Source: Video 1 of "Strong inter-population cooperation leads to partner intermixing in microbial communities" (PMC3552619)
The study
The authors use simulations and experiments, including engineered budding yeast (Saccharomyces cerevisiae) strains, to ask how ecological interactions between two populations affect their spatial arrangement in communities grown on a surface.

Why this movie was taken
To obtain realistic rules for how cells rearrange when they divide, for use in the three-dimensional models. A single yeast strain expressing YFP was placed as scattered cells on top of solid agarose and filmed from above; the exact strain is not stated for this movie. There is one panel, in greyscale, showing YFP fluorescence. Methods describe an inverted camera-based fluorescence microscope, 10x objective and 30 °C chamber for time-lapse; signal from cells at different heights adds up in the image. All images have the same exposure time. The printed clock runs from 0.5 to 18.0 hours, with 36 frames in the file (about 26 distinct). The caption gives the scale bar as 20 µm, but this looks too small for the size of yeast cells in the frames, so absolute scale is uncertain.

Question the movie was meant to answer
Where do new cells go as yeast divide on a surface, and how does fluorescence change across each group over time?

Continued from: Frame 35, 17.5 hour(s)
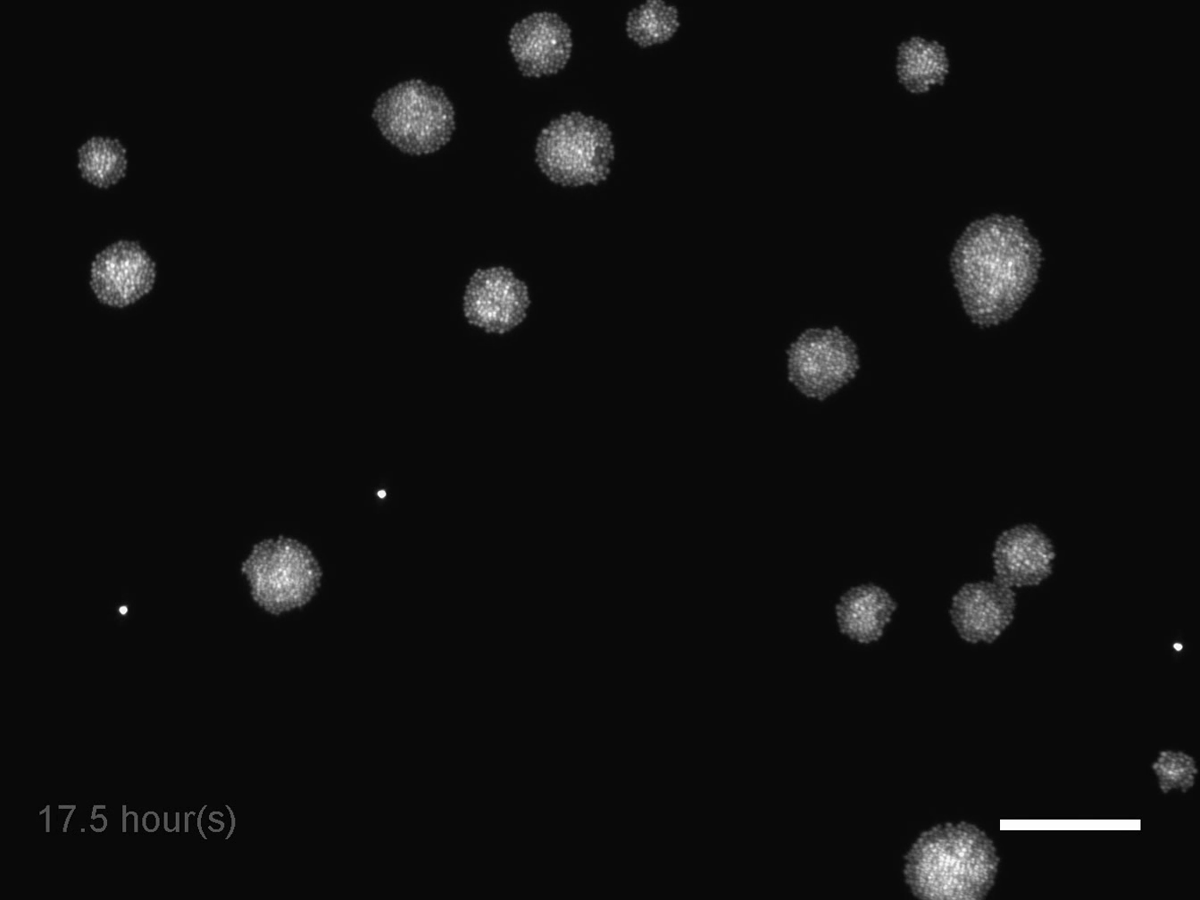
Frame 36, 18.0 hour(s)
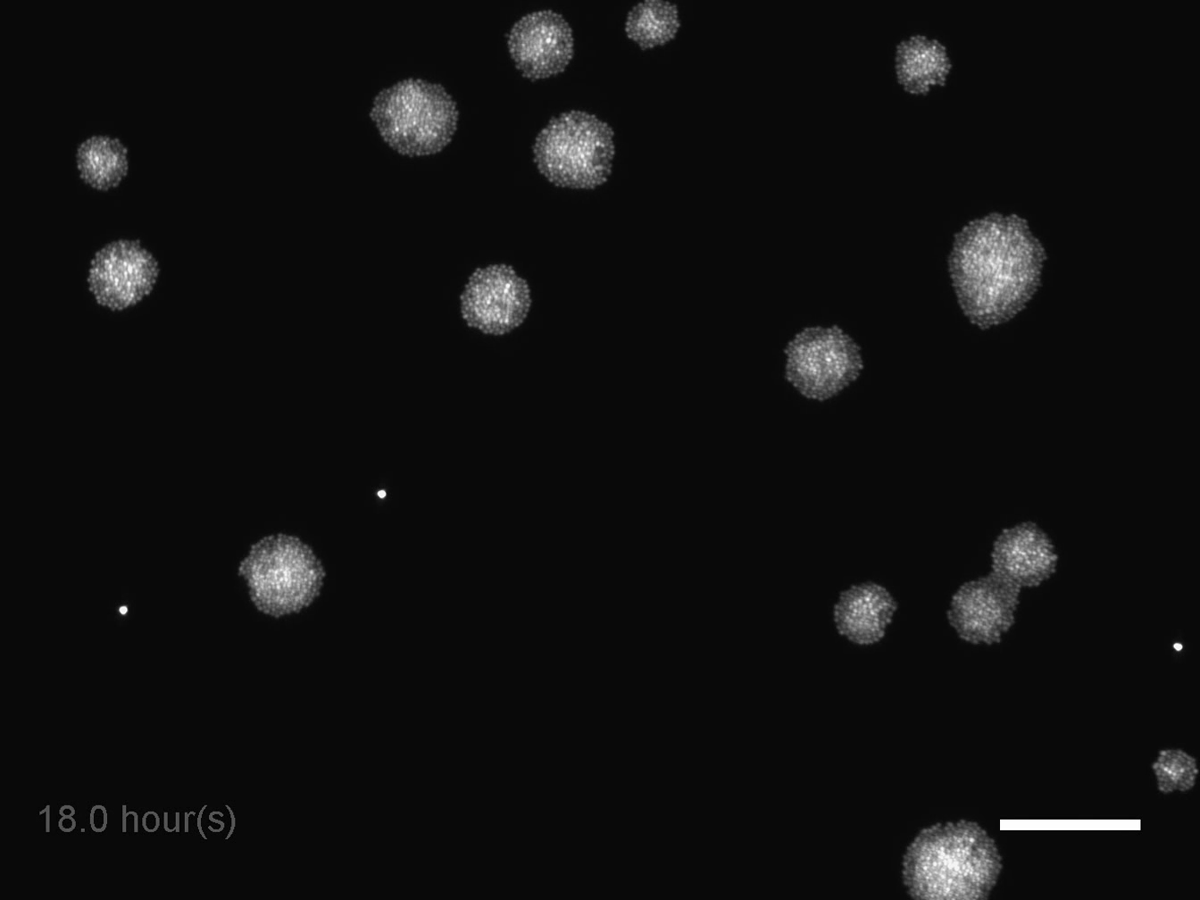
The yeast are widening the new bridge between the two recently joined patches, from a band about four cells wide to one of six or seven within half an hour. The neck stays at the rim's dim YFP level while both patch interiors are brighter, so daughters and pushed neighbours are probably filling open agarose there in a single layer. Meeting has again not forced cells upward. Elsewhere footprints gain roughly a tenth, matching the preceding rate, with no sign that spreading has stopped. The pockets left by the two vanished points are still YFP-poor, now largely ringed by rim cells.

By the end, most patches keep a dim rim around an interior two to three times as bright, best explained by new cells going sideways first and later also upward, mainly away from the edge. Rim YFP has hardly changed since 5 hours, so a general rise in YFP is not the cause. Higher YFP per interior cell could contribute, and a view from above cannot count layers. The three very bright spots never divided, so they were probably dead cells or particles.

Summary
Each yeast founder divides and leaves its descendants touching, because the cells cannot move away and are displaced only by budding and pushing. At 0.5 hours the community is scattered singles, pairs and small clusters. After slow early growth, patches at 5 hours hold a few cells in what looks like one layer, with similar YFP per cell. A brief bright point appears in one patch at 5.5 hours, and from 6 to 7.5 hours others appear, probably cells lifted onto others. By 10 to 12.5 hours the largest patches have bright interiors behind dim rims, and by 15 hours most do. Rims keep advancing across the agarose, so spreading and probable stacking run together. Neighbouring groups merge at about 2.5, 11 to 11.5, 13 and 17.5 hours, and daughters and displaced cells fill the gaps. Outlines become rounder as notches fill. Growth continues at 18 hours. Three intense spots never divide and were probably dead cells or particles.

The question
The movie answers it partly. New cells clearly go sideways first: by 7.5 hours patches are wider, with most cells still resolvable side by side, and rims advance through 18 hours. Later some probably also go upward, mainly in the interior. YFP is even across young patches, then rises inside to two to three times the rim by 18 hours, while the rim stays at its early level. Lasting central brightening sets in at very roughly three to five cells' radius, with brief bright points in patches of about eight cells. The same group attributes bright centres to multiple layers beyond about a five-cell radius, and models cells as budding sideways until surrounded by about five cells on each side, then mostly upward (PMC3823188). Here stacking remains an inference, because summed signal cannot separate extra layers from more YFP per cell. Individual daughters are not tracked, so exact rearrangement rules and layer counts are not shown.

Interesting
1. Total YFP doubles about every 2.4 to 2.6 hours from 5 to 18 hours, while footprint doubling slows from about 2.7 to 3.3 hours. Spreading probably slows because daughters go up, not because division slows. Larger patches advance their rims faster, so interior growth probably pushes the rim too. Fairly sure of the trend; raised cells may look extra bright. Test by tracking single cells in confocal stacks.

2. Merging patches form no lasting bright seam, and the bridge at 17.5 hours fills faster than division there allows. Cells may be pushed in from the rims or drawn by the liquid film. Fairly sure of the pattern, less of the cause. Test with minute-scale imaging of differently labelled clones on wetter and drier agarose.

3. Intense points vanish within half an hour or so in two ways. Interior ones, as at 5.5 hours, leave an even layer, perhaps a raised cell dropping back. Rim ones, as at 16.5 hours, leave a YFP-poor pocket, perhaps a cell dying. Unsure. Test with minute-scale confocal imaging and a viability dye.

